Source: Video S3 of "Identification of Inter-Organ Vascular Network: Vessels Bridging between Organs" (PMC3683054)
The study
The authors use confocal and two-photon microscopy of living transgenic zebrafish larvae to examine the anatomy of blood vessels in and around the liver and pancreas during development.

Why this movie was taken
It is part of the time-lapse analysis of how vessels in this region develop. The larva is Tg(lfabf:DsRed;elaA:egfp);Tg(fli1:egfp), anaesthetised, mounted on its side in agarose and kept at 28 °C; no other treatment is stated. DsRed (red/orange) marks the liver. EGFP (green) marks both vascular endothelial cells (fli1) and exocrine pancreas (elaA), so colour alone does not separate vessels from pancreas. Single panel, 3D-rendered confocal z-stacks seen from the right side, dorsal up, anterior left, focused on the portion between pancreas and liver. Filming begins at about 4 days post fertilization; one stack every 5 min for 30 h (about 360 frames), with a clock (days, h:min:s) at bottom left. Scale bar 40 µm.

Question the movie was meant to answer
How do the green vessels, the liver and the pancreas change over time in the region between the two organs, if at all?

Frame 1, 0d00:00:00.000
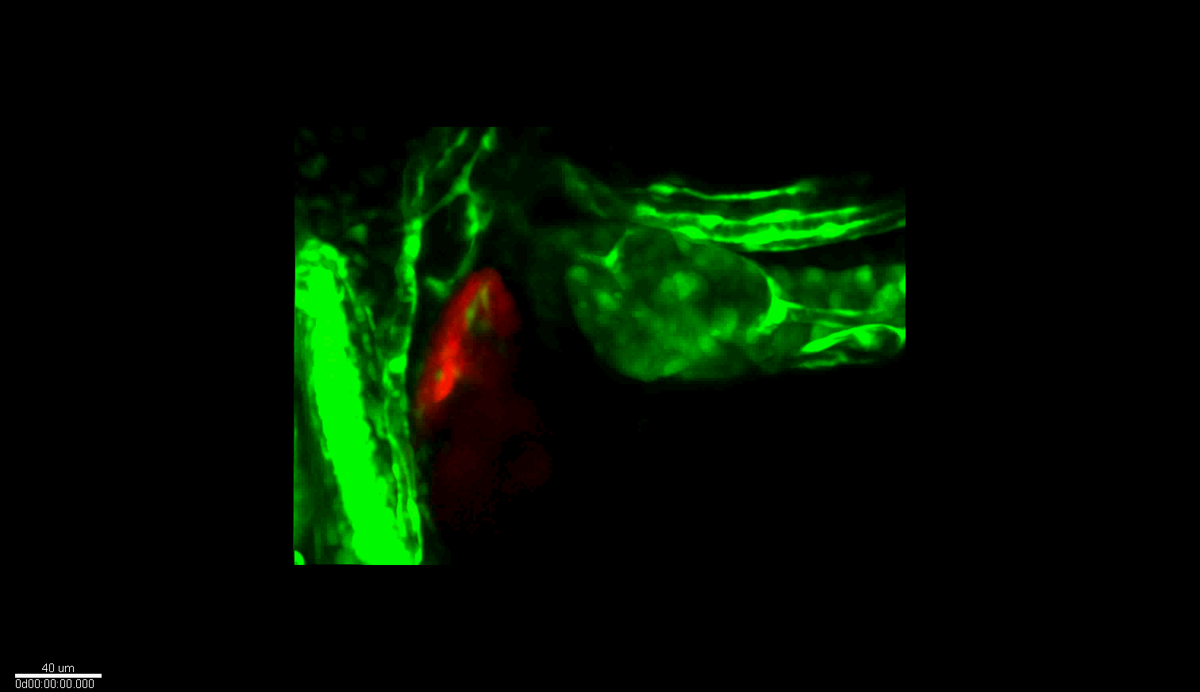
The larval liver and exocrine pancreas are two gut-derived glands that mature while vessels spread around and into them. Hepatocytes make lfabf:DsRed and pancreatic acinar cells, which secrete digestive enzymes, make elaA:egfp, while fli1:egfp outlines endothelium. In zebrafish generally, blood draining the gut and pancreas enters the liver through portal vessels and filters through sinusoids before returning toward the heart. The movie asks whether the vessels linking these organs are still being remodelled after 4 days, by sprouting, fusion or regression, as the glands grow.

At the start, both organs are already differentiated and vessels are already in place around them. The liver shows a strongly DsRed-positive wedge with a much fainter ventral part, probably deeper or less well imaged tissue. Small EGFP patches within the wedge are probably sinusoids. The broad, lumpy EGFP mass behind it is most likely pancreas, whereas the sharper, branched strands at its margins and the parallel tracks above it look like vessels. Branched vessels also run in front of the liver, beside a very bright band that may be non-vascular fli1-expressing tissue. Between liver and pancreas I see no clear bridging vessel, although one could be too dim or too deep to detect.

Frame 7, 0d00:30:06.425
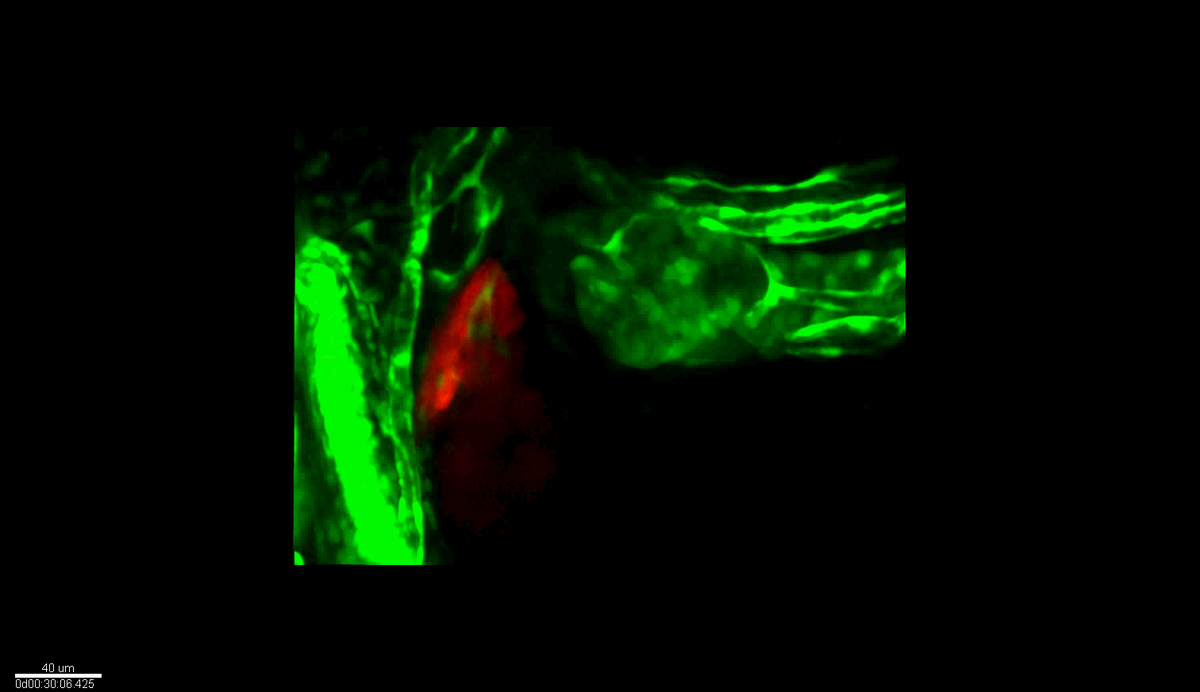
The vessels and both glands hold their arrangement over this half hour, with no convincing sprouting, fusion or regression. The branch points in front of the liver persist, and so do the forked strand behind the pancreatic mass and the strand at its anterior dorsal edge. Their persistence suggests an established network rather than one being rapidly rebuilt, although half an hour is short for seeing slower remodelling.

The pancreas and neighbouring vessels shift slightly dorsally together, and the tracks above them tilt. This is better explained by the larva settling or changing posture, perhaps with some gut movement, than by endothelial migration. The anterior ends of those tracks fade and the outline of the ventral posterior vessel narrows, but a change in imaged depth could cause both, so I would not call either regression or constriction. The DsRed-positive liver wedge looks slightly longer, too soon to attribute to growth. No bridging vessel has become visible between the organs.

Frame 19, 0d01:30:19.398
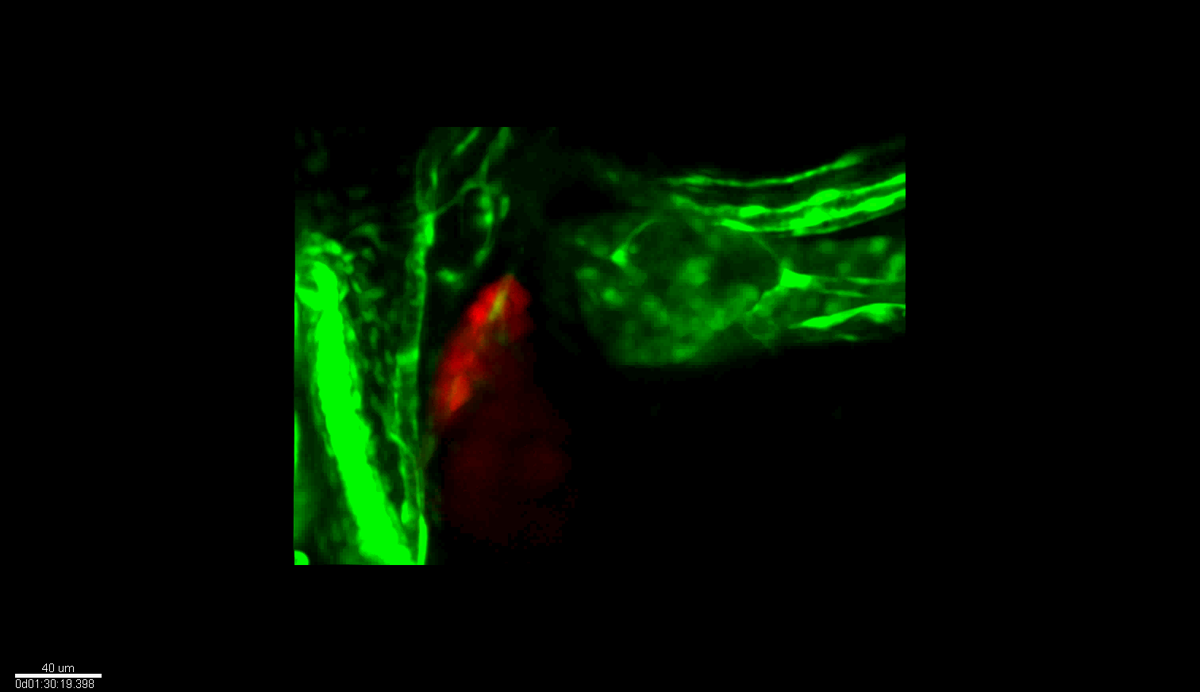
The vessel network keeps its main layout over this hour, but the endothelium at the posterior edge of the pancreas may be changing locally. The forked strand there keeps its posterior branches, while its short ventral limb becomes a longer, thinner process beside a small rounded outline that emerges gradually. This could be an endothelial extension feeling its way along the gland, or the start of a small loop. Equally, a slight rotation could be exposing a vessel that was already there, so I would not yet call it sprouting or fusion. Thin arcs still link both marginal strands to the dorsal pancreas, probably part of a vessel curving around it.

The liver shifts posteriorly and slightly ventrally, and the pancreas shifts posteriorly with its vessels, which fits tissue displacement better than endothelial migration. The loop in front of the liver looks broken and the most ventral strand behind the pancreas fades, but both losses come late and accompany the shift, so focus or depth may explain them. I still see no bridging vessel.

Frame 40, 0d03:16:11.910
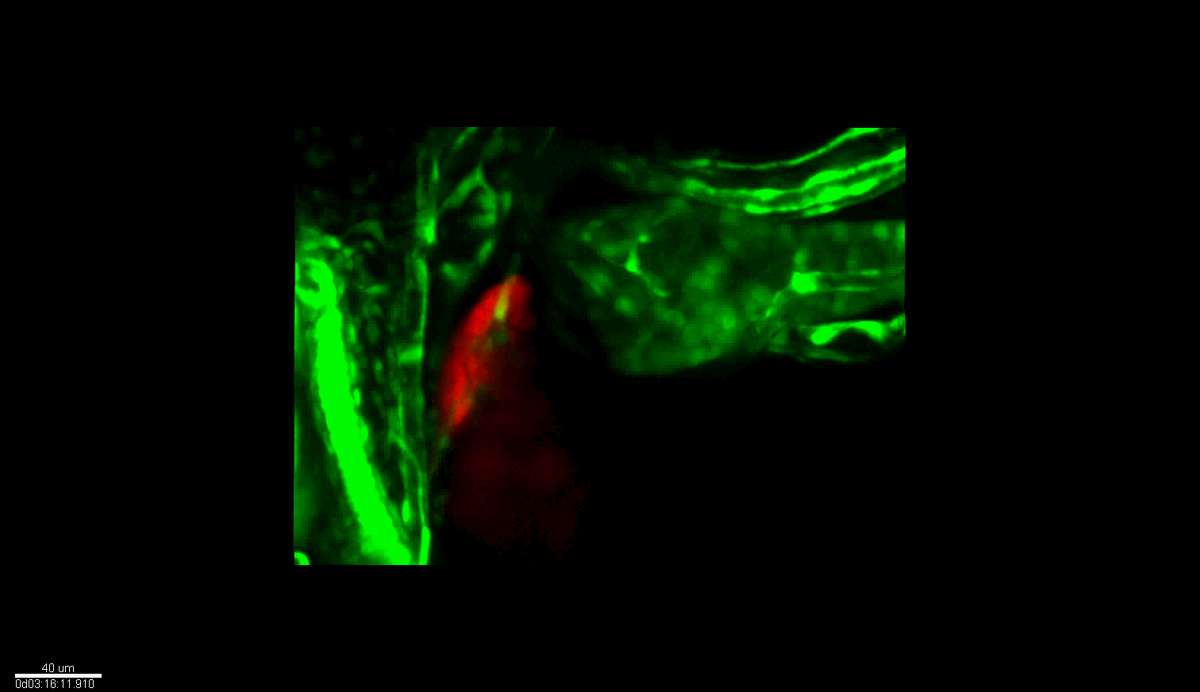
The endothelium around the pancreas now seems to be remodelling on a fixed framework: the thin dorsal connections are lost while both branch nodes stay bright. The posterior arc thins, then breaks up from its dorsal end, leaving a stub on the node that shortens to a small knob. This stepwise order looks like pruning, in which a slender connection retracts into the vessel it came from, perhaps because it carried little flow, though flow is not visible here. The anterior arc fades too, while a process running ventrally and posteriorly from its node becomes clearer, possibly a new extension. Because both arcs dim as ventral strands emerge and the dorsal margin of the gland rises by about 6 µm, a slight roll could explain much of this.

The ventral posterior vessel now arches over a dark gap. The strand below it has reappeared, so its earlier fading was not regression; nor does the small rounded outline settle into a definite loop. The liver's EGFP streaks persist within the DsRed wedge, and a faint, short endothelial strand now projects from the dorsal tip, perhaps the start of a vessel leaving or entering the liver. Nothing yet joins it to the pancreas.

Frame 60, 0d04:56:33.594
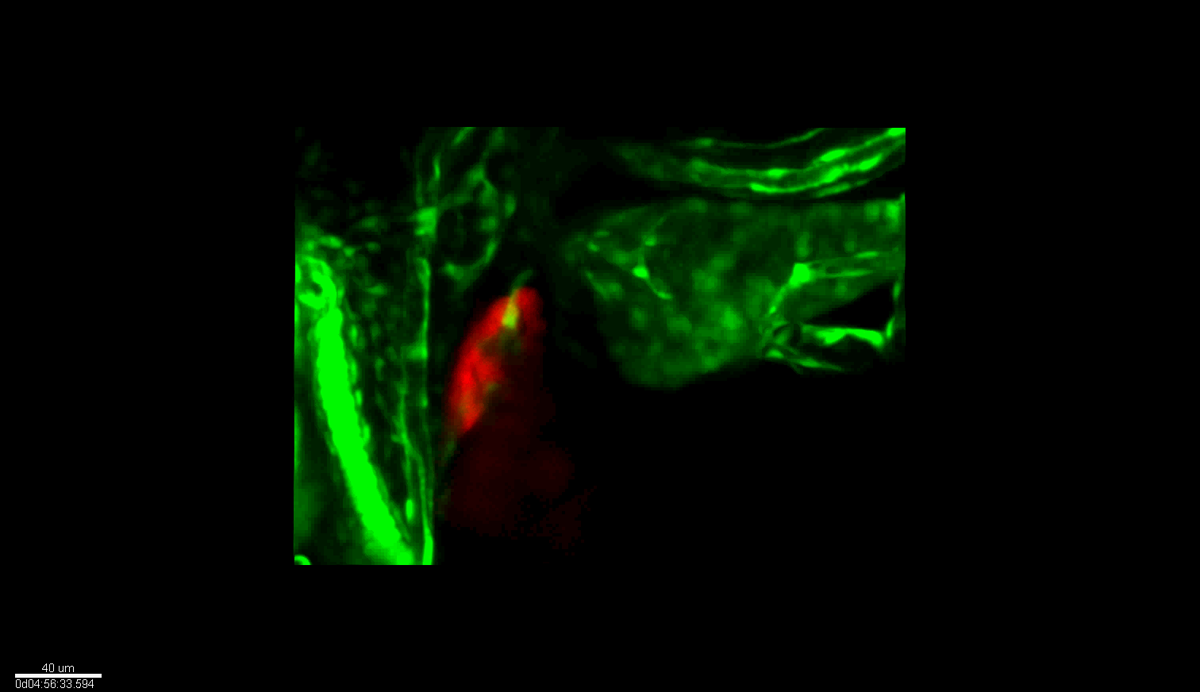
The endothelium at the posterior ventral edge of the pancreas now reads as a more connected network. The limb descending from the bright posterior node thickens into a continuous strand, and where it meets the ventral vessels a small ring around a dark centre becomes distinct in the second half of the interval. I earlier said this outline did not settle into a loop; it now does, perhaps a vessel seen end-on or endothelium joining around a gap. A strand also appears farther posteriorly, meeting the ventral vessel.

The gland tilts, its anterior node moving ventrally and its posterior node slightly dorsally, while the gap above the ventral vessel widens. Tilting could therefore expose existing vessels, so new fusion is unproven. The thin anterior dorsal arc is visible again, so its earlier fading was not pruning; the posterior arc has not clearly returned.

The liver shifts slightly posteriorly, and the short endothelial strand beyond its dorsal tip becomes brighter and longer, as expected of a vessel extending out of the liver or turning into view. It does not visibly reach the pancreas.

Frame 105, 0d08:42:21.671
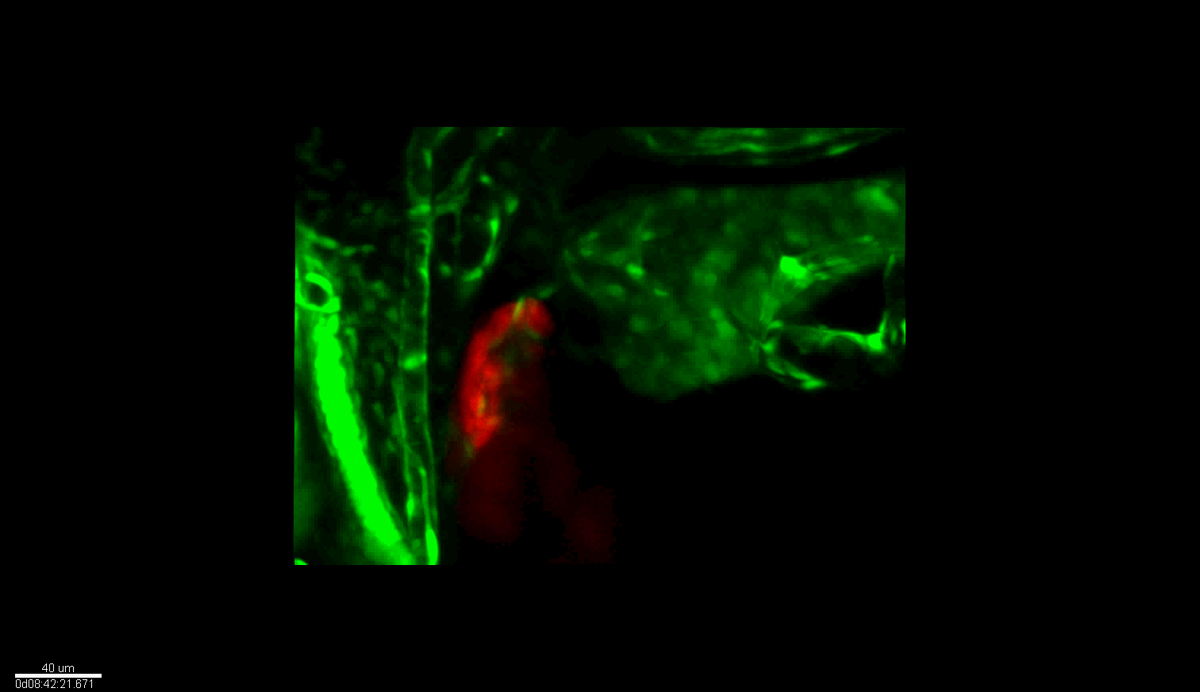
The endothelium at the posterior ventral edge of the pancreas keeps its connections while the spaces between them open. The small ring loses its closed outline about halfway through, and its strands spread into a fan from one junction on the gland. I had leaned towards a loop forming there; a junction of crossing or diverging vessels now seems likelier. The upper strand still reaches the posterior vessel as the lower one swings ventrally, so the gap widens without clear pruning. Stretching by the gland or gut could do this, as could rotation.

The pancreas profile expands dorsally and ventrally as the tracks above move away, compatible with growth but also with rolling. Its anterior strand becomes beaded and the dorsal arc fades late, too ambiguous to call regression.

The liver's EGFP streaks rearrange, probably sinusoids changing shape or coming into view. A short strand at its dorsal tip now points towards the pancreas, but no continuous bridge is visible. In front of the liver, paired walls now outline a tube more clearly.

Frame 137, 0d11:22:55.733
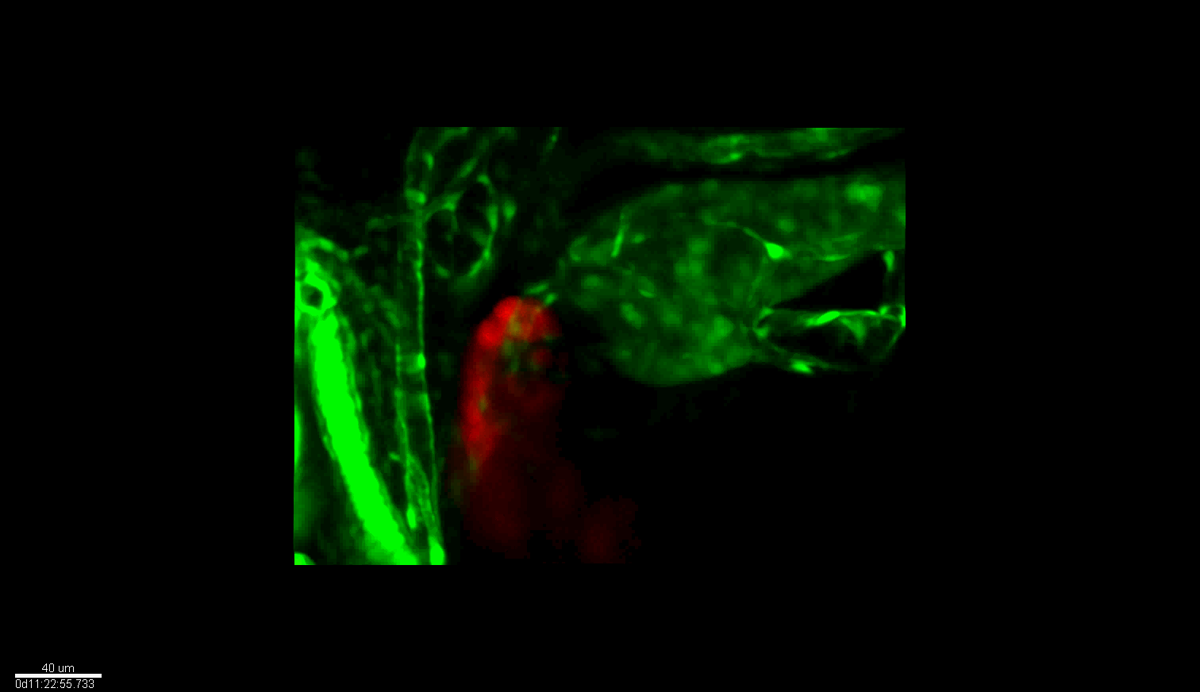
The endothelium of the posterior pancreas shifts its visible connections while its bright node persists. The limb descending from that node thins and fades to a faint trace, and from about midway a fine process appears on its anterior dorsal side and lengthens over the gland. It runs roughly where the posterior arc was lost, so my pruning interpretation now looks weaker: the arc may have regrown, or a rolling gland may have carried it out of view and back. The coordinated fading of one limb as another emerges favours rolling, but does not exclude sprouting.

Behind the gland, the upper ventral strand straightens into a continuous span and a fainter lower strand joins it posteriorly, enclosing a gap. This could be network consolidation or endothelium turning into view.

At the liver's dorsal tip, short EGFP segments multiply and nearly reach the anterior pancreas, the best candidate yet for a connecting vessel, though continuity and a lumen remain unproven. The dorsal DsRed-positive liver broadens around darker spaces, possibly sinusoids.

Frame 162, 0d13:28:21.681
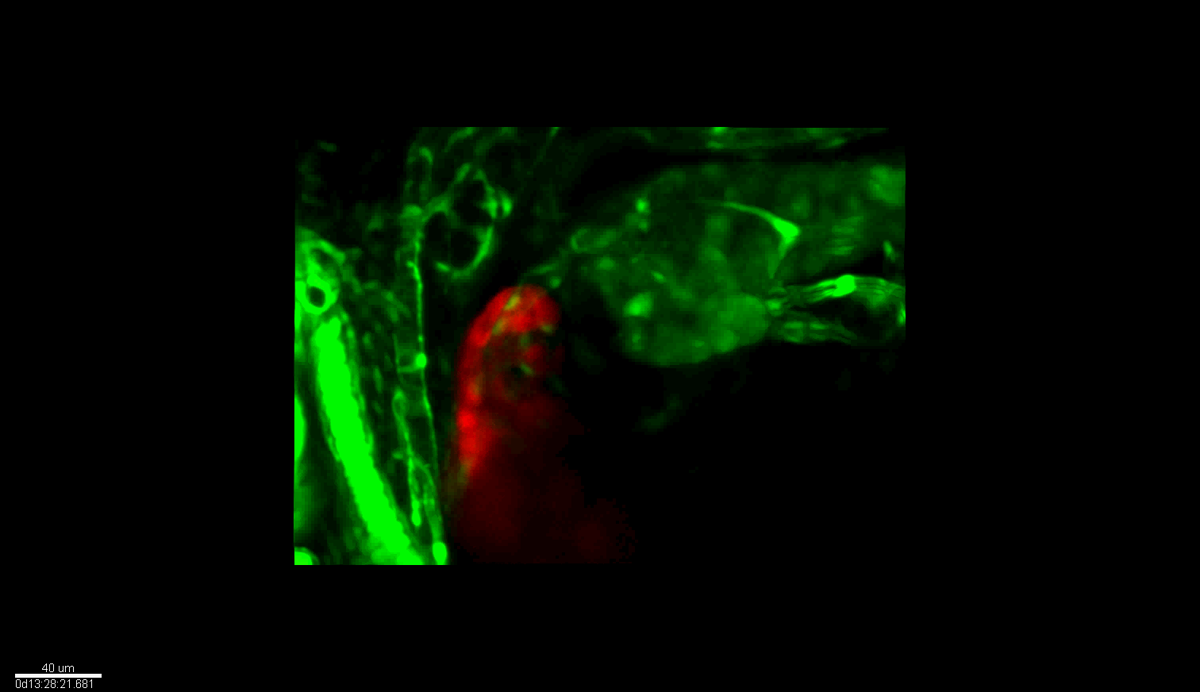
The endothelium of the posterior pancreas looks sturdier: the process running anterior dorsally from the bright node thickens and stays attached throughout. This persistence weakens my earlier pruning reading further. The node becomes triangular as a short ventral limb is seen again at the end, so that limb's earlier fading was probably not regression either.

Late in the interval, the node appears doubled and the strands behind it split into parallel copies. This is most likely movement during the stack, perhaps gut contraction or a shift of the larva, rather than new branching. Afterwards the ventral vessels lie closer to the gland and the gap above them narrows, fitting displacement more than vessel fusion.

At the liver's dorsal tip, the EGFP segments align into a nearly continuous strand reaching the anterior pancreas, then become thinner and fainter. This strengthens the case for a connecting vessel, but not for a perfused one. A second faint strand emerges below the pancreas, of uncertain origin. The DsRed-positive liver broadens around its dark, EGFP-edged spaces, compatible with hepatic growth around sinusoids or with turning.

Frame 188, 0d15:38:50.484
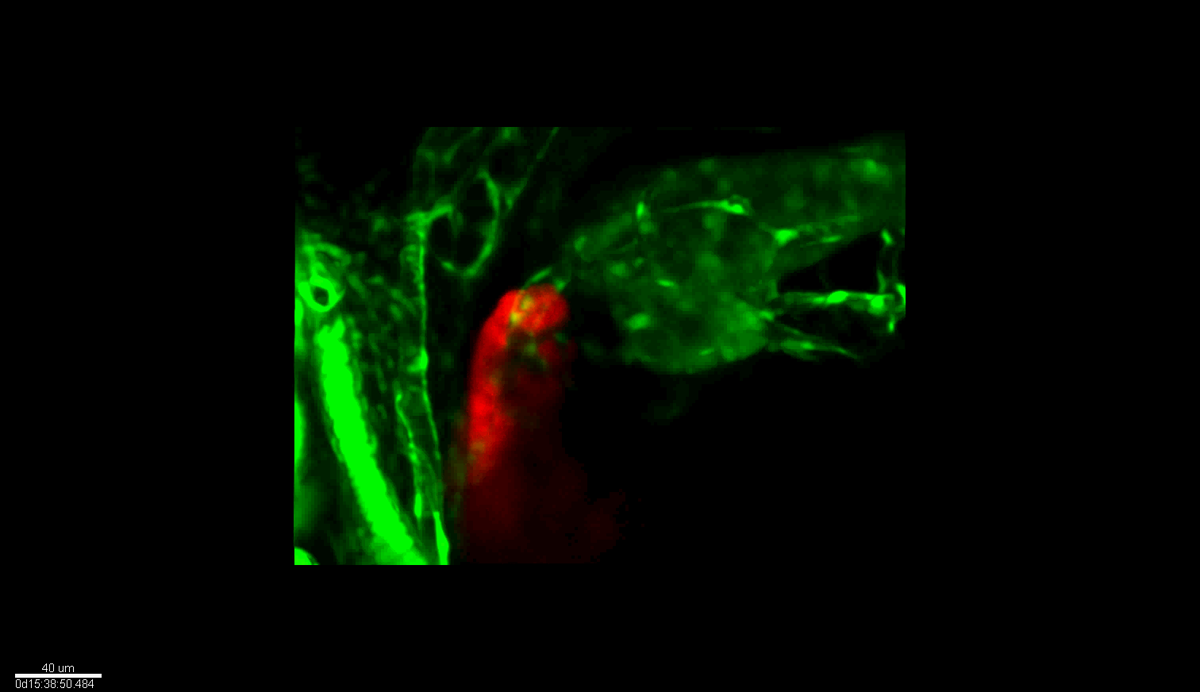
The endothelium over the dorsal pancreas now shows its clearest remodelling so far. The process from the posterior node links up with the bright anterior node as a continuous arch. A swelling then stands out on it from about 14 h 50 min, some 20 µm from the posterior node, and shifts anteriorly as that node shrinks, so that they are about 25 µm apart by the end. The arch between swelling and node is then thin or broken, and the swelling has a small irregular, forked outline. This order suggests an endothelial cell body sliding along the arch, stretching or loosening its hold on the posterior node. The node keeps its place on the gland, so rolling alone explains the shift less well, though pruning is unproven.

Behind the gland, the gap above the ventral vessels opens, narrows and reopens, so its earlier narrowing was transient displacement, probably gut movement. Those vessels stay connected throughout.

At the liver's dorsal tip, bright endothelial segments persist and only faint signal still joins them to the pancreas, so the candidate bridge is weaker but not lost. The DsRed-positive liver keeps its width of about 38 µm just below the tip, so its earlier broadening has neither continued nor reversed.

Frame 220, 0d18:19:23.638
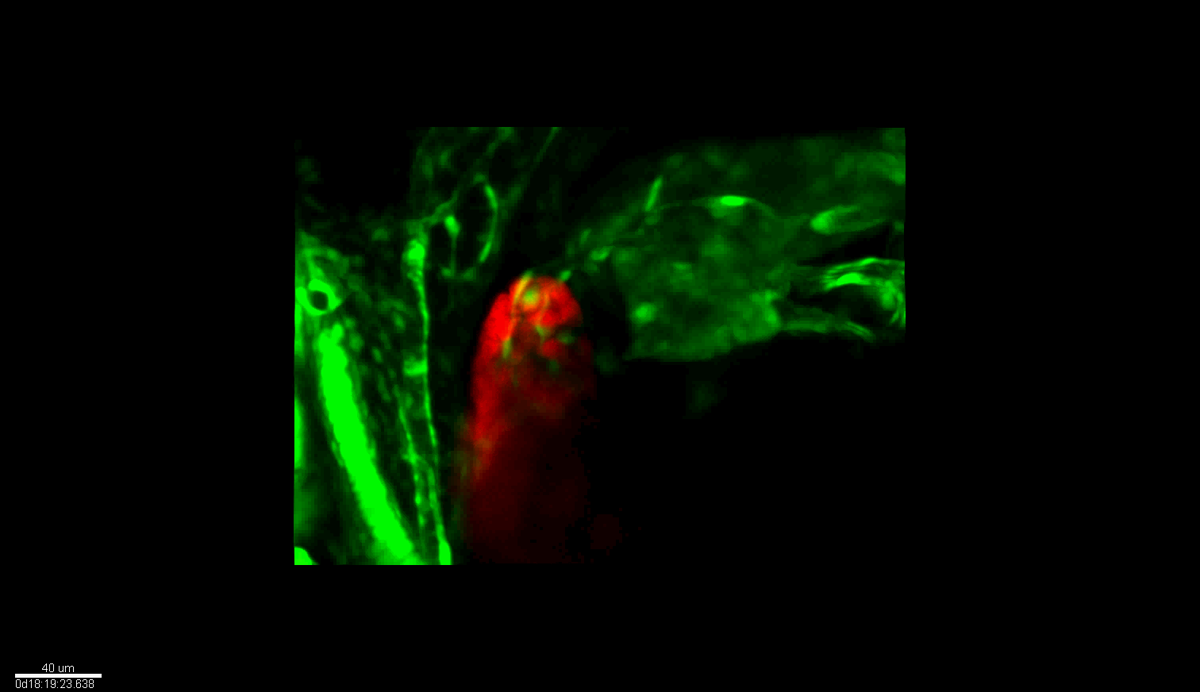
Two endothelial cell bodies over the dorsal pancreas now seem to draw apart along the arch. The swelling slides about 7 µm farther anteriorly in the first 40 min or so, while the posterior node moves the other way, loses its corners and becomes a smooth oval by about 17 h. Their separation grows from about 25 to more than 40 µm. Opposite movements argue against simple drift and support cells migrating or being pulled along a shared process, although rolling could add to it. The thin link to the oval fades, so detachment is possible, but a fine thread may remain. The gap behind the gland closes and reopens between stacks, probably with gut movement, and the oval separates while it is open.

In front of the liver, a process descends across the vessel loop to its ventral rim. By about 17 h 50 min a fine beaded filament continues beyond the rim, probably a new endothelial sprout.

The DsRed-positive liver broadens to about 43 µm near its tip, with a clearer EGFP strand inside, probably a sinusoid or larger vessel. A dark space, unlabelled by either reporter, lies between most of the liver and pancreas; the gallbladder, distinct by 80 h in zebrafish (PMC3375260), is one candidate. Faint signal along its dorsal edge still joins the liver tip to the pancreas.

